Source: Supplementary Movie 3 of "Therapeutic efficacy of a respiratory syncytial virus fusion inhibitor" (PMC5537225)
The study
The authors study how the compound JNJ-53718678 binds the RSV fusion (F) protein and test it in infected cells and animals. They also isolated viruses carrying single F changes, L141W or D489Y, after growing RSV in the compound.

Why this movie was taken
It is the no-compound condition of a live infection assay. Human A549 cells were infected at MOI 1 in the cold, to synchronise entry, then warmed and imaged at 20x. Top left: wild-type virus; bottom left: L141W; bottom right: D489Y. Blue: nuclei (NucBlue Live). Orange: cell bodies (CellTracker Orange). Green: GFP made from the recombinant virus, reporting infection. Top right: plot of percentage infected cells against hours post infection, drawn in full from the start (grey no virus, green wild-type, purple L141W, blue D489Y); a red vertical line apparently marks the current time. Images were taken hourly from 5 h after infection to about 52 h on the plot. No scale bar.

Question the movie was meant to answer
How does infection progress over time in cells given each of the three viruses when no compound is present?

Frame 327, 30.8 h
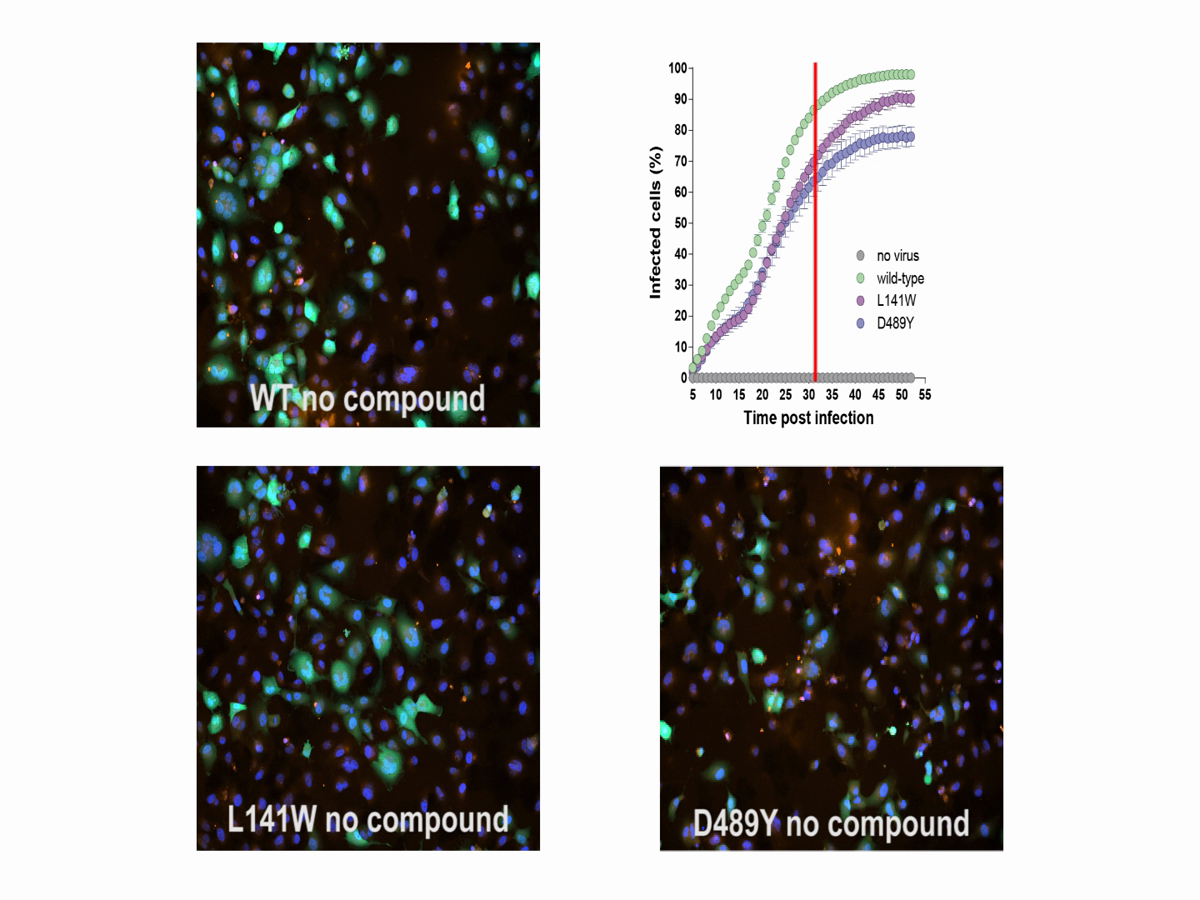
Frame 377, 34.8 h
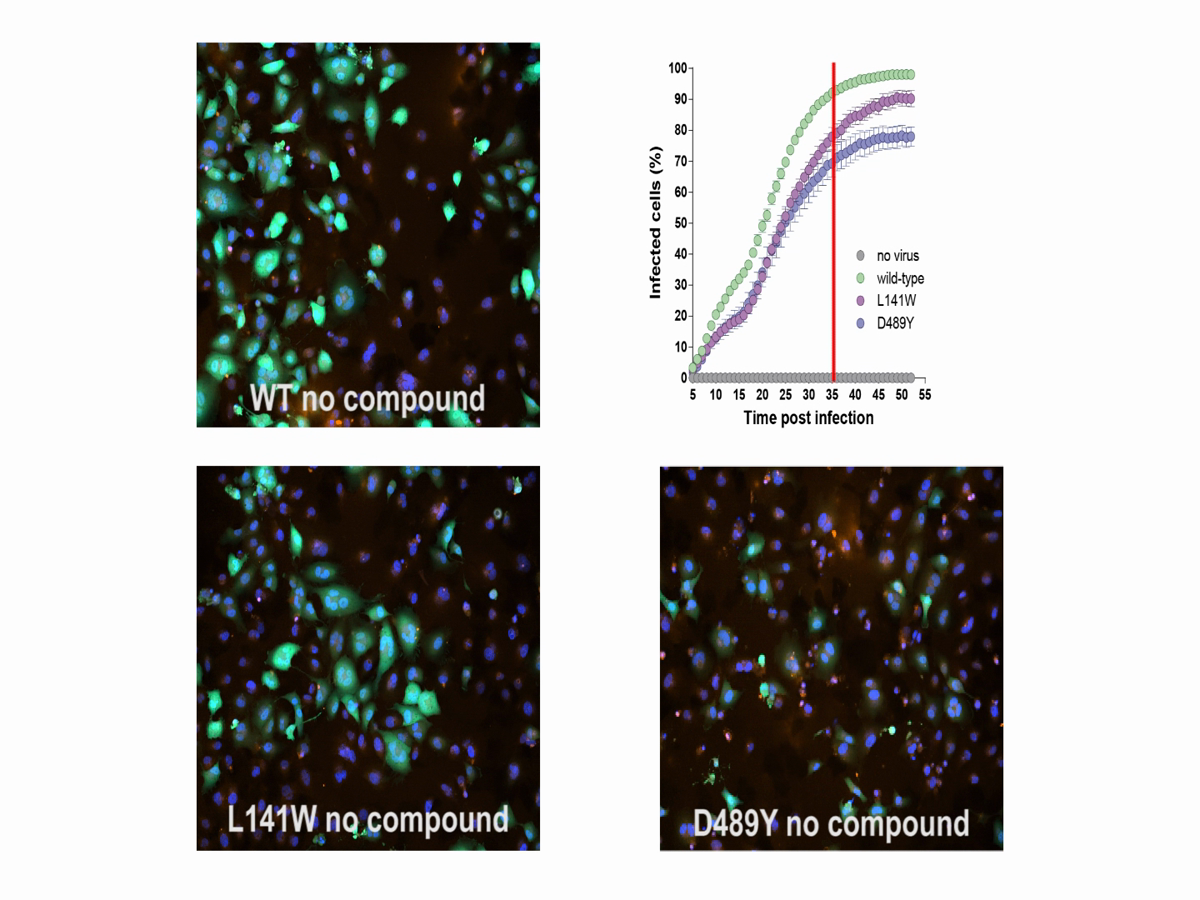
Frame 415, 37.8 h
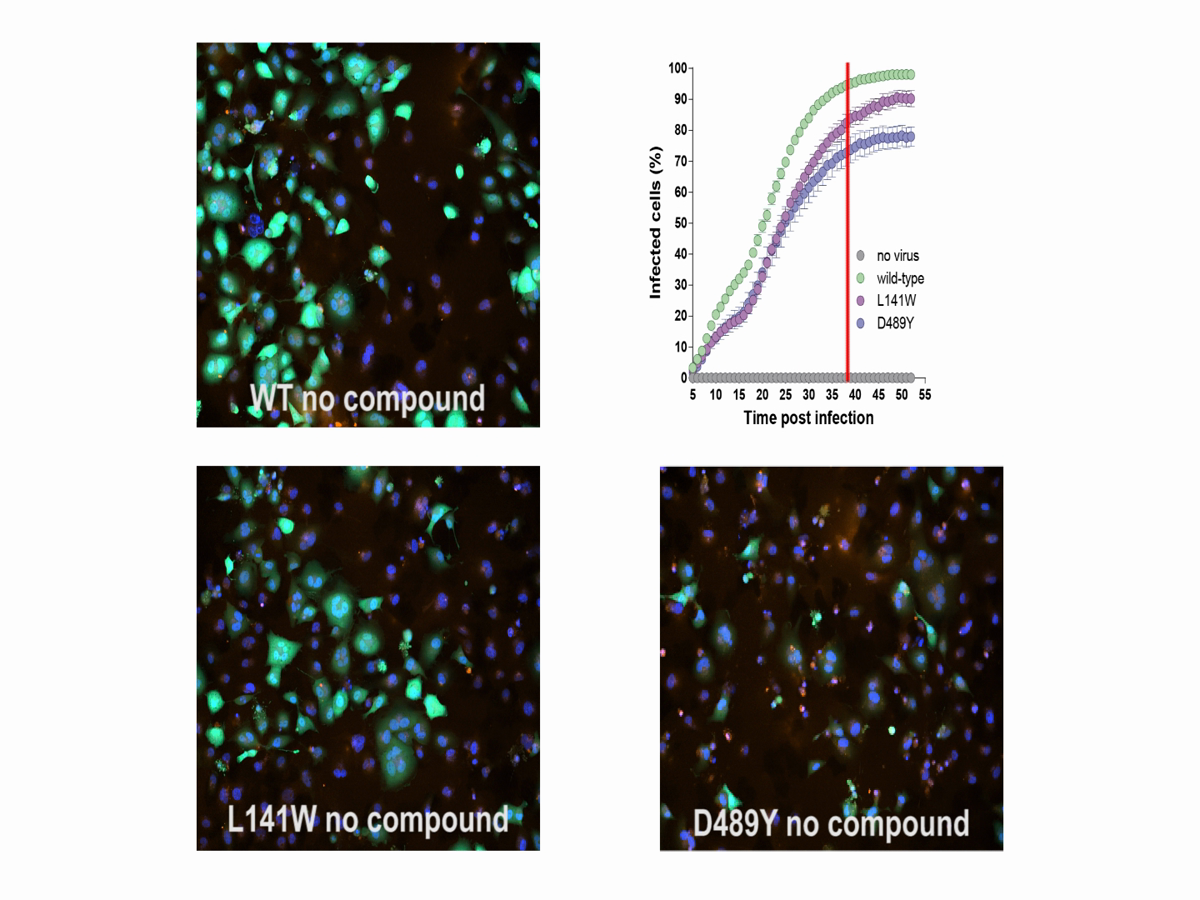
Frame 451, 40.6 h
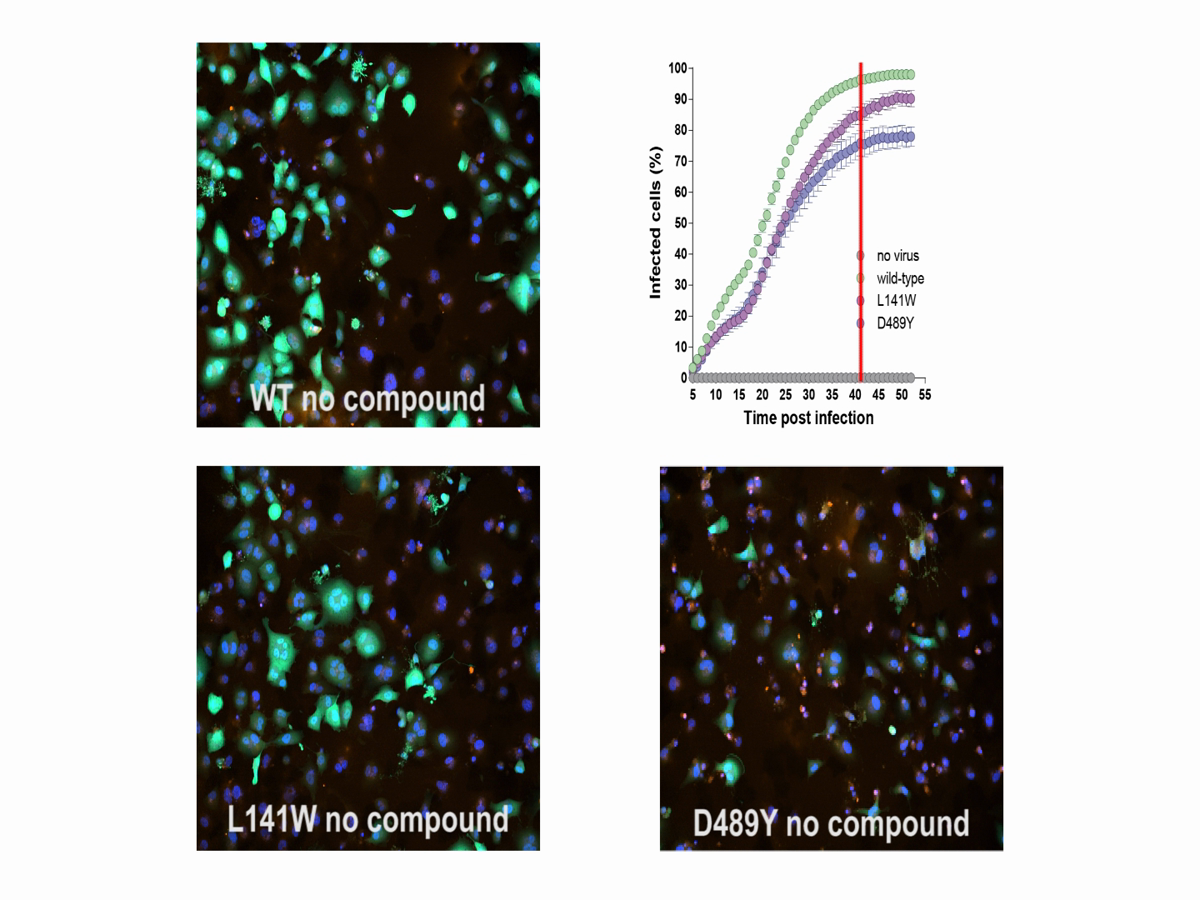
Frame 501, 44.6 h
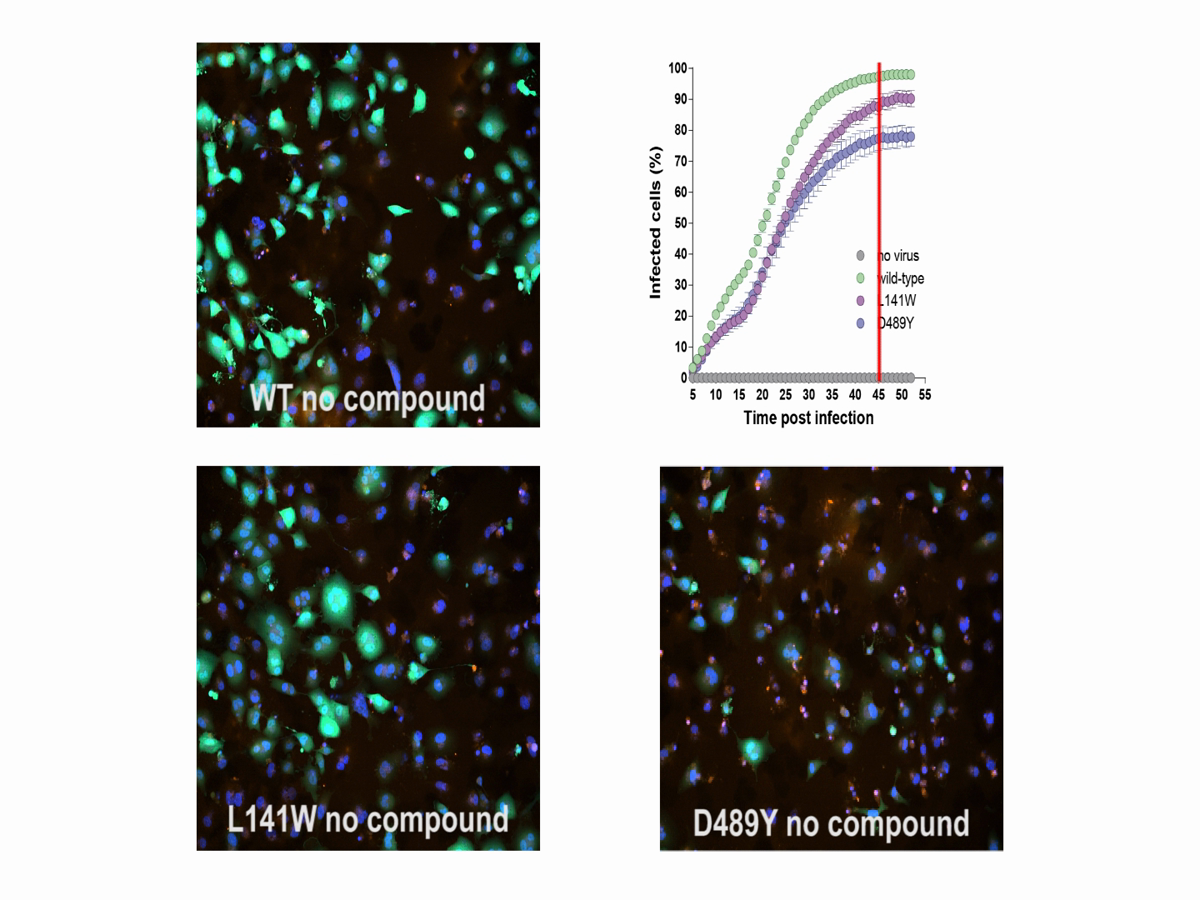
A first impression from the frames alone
D489Y infection ends in mostly dim cells after its bright cells are lost. Seen: D489Y cells look about as bright as the others at about 23 h. Bright ones fragment from about 29 h and total field GFP levels off, yet the plot climbs from about 64% to 78%. Later positives stay dim while wild-type and L141W cells become very bright. Inference: either highly expressing cells are selectively removed, or second-round cells express less, for example through an interferon response or low input. The plateau with about a fifth of cells uninfected fits protected bystanders or too few progeny.

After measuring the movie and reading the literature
D489Y-infected cells stay dim, many bright ones die
In the single field shown, cells infected with a drug-resistant RSV start making the green infection marker almost normally, but many bright ones soon break up and later-infected cells stay dim even while alive, which a plot of percent infected cannot show.

Stated first: cause is untested. Nothing here measures interferon, caspase, viral genomes or titre, and there is one field per virus.

rgRSV224 infection makes cells green, so brightness is a rough readout of viral expression. The paper scores each cell only as positive or negative and concludes the escape mutants spread less. The reader noticed that D489Y cells also stay dim. That holds.

At 23 h D489Y cells match L141W and are somewhat below wild-type. Then D489Y field GFP stops rising near 29 h, while wild-type triples from 25 to 37 h. Other channels match.

The plot's climb from 59% to 78% is not a growing number of infected cells in this field: positives stay near 50, then 40, while negatives and intact nuclei fall. New positives offset losses.

The firmest result is dimness without death. Among cells followed 15 h after turning green, 1 of 34 D489Y cells peaked above 100, against 23 of 52 wild-type and 15 of 43 L141W. Cells turning green at 25-37 h reach about half the brightness of either comparator; early ones do not differ significantly. Yet early D489Y survivors also plateau low (1/19), so this is not purely a second-round defect.

Loss of bright cells is also seen, less firmly. Among brightness-matched objects at 25 h, 3 of 11 D489Y were still linked 10 h later, against 11 of 13 and 9 of 9, and strips show fragmentation. Matched sets at 31 h, nucleus tracking and pyknosis counts do not support it.

Fusion into larger cells does not suffice: GFP integrated over each late cell is also low (6,900 against 18,000 and 16,400). Low input is weakened by a few late wild-type cells under compound that become bright. With compound, D489Y again shows dim late cells and heavy cell loss, but L141W is dim there too, so the effect is not shown to be D489Y-specific.

A spreading restrictive state is my leading inference, at about 40%. RSV stocks rich in defective genomes split A549 cells into dying high-virus cells and surviving restricted ones (PMC5630589). These mutants were passaged and cloned, with only F, G and SH sequenced, so the stock may be responsible rather than D489Y.

Decisive tests: rebuild D489Y in a clean background, compare stocks for defective genomes, and track brightness per cell with JAK or caspase blocked, in several fields.

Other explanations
1. D489Y itself (F function or cytotoxicity) causes earlier death and weaker expression: about 25%. For: intact nuclei 122 to 66. Against: GFP made after entry should not depend directly on F; wild-type and L141W fields also lose nuclei. Not separable from stock effects here.
2. Low input per second-round cell: about 15%. For: lower first plateau, little total signal. Against: late wild-type positives under compound become bright (35, 74, 106 at +3, +6, +9 h; n=9, 9, 6); small n, other condition.
3. GFP dilution by fusion or spreading: about 5% as sole cause. For: large dim multinucleate cells persist in D489Y. Against, now tested: integrated GFP over each late cell's own area is also low, 6,900 vs 18,000 wild-type and 16,400 L141W (p=2e-5, 0.002); neighbour density is similar or lower; syncytia in wild-type and L141W become bright.
4. Only selective loss of bright cells: about 8%; see the 1/34 count and slow late rise.
5. Unrepresentative field: about 12%. Both halves agree, but the right half has 8 vs 8 cells.
6. Display scaling, focus, bleaching: about 3%.
(Percentages with the best explanation are rough; causes can co-occur.)

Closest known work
Nearest: PMC5630589 (opened): A549 cells infected with RSV rich in defective genomes split into full-length-high cells that die and defective-genome-high survivors; the TNF mechanism was worked out with Sendai virus. Same cell line and a similar split of fates. Differs: RNA FISH and caspase staining, no F mutant, no GFP time course; whether this stock has defective genomes is unknown.
PMC8475503 (opened): K394R is hyperfusogenic, unstable and less fit; D489Y listed as an escape mutation. No brightness or survival in passages read.
PMC3836501 (opened): one F change (K66E) alters growth and cytopathic effect in Vero cells.
PMC3514128 (opened): GFP position affects RSV growth; background.
Not opened: PMC12863690 (ziresovir), PMC4559413 (RSV defective genomes and antiviral response); titles and openings only.
Left as new: per-cell GFP and fate for the D489Y isolate over 52 h, showing that lower 'fitness' includes dim expression and loss of bright cells.

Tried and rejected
Nucleus survival by GFP class: no virus difference; saturated nuclei are missed, so inconclusive and reported as evidence against. Bright-object linking at 16 px inflates persistence in dense wild-type (mirrored null 0.33-0.53), so tighter gates and brightness matching were added; matched 31 h sets did not support faster D489Y loss. Pyknosis counts in tracks were alike (38, 37, 27 for D489Y, wild-type, L141W) and do not support more death in D489Y. D489Y early-versus-late without compound is weak (ring p=0.18, nuclear p=0.04). Dilution by fusion tested and not sufficient. Late-only survivor contrast with L141W not significant (p=0.08). No multiple-test correction; cells in one field are not independent.

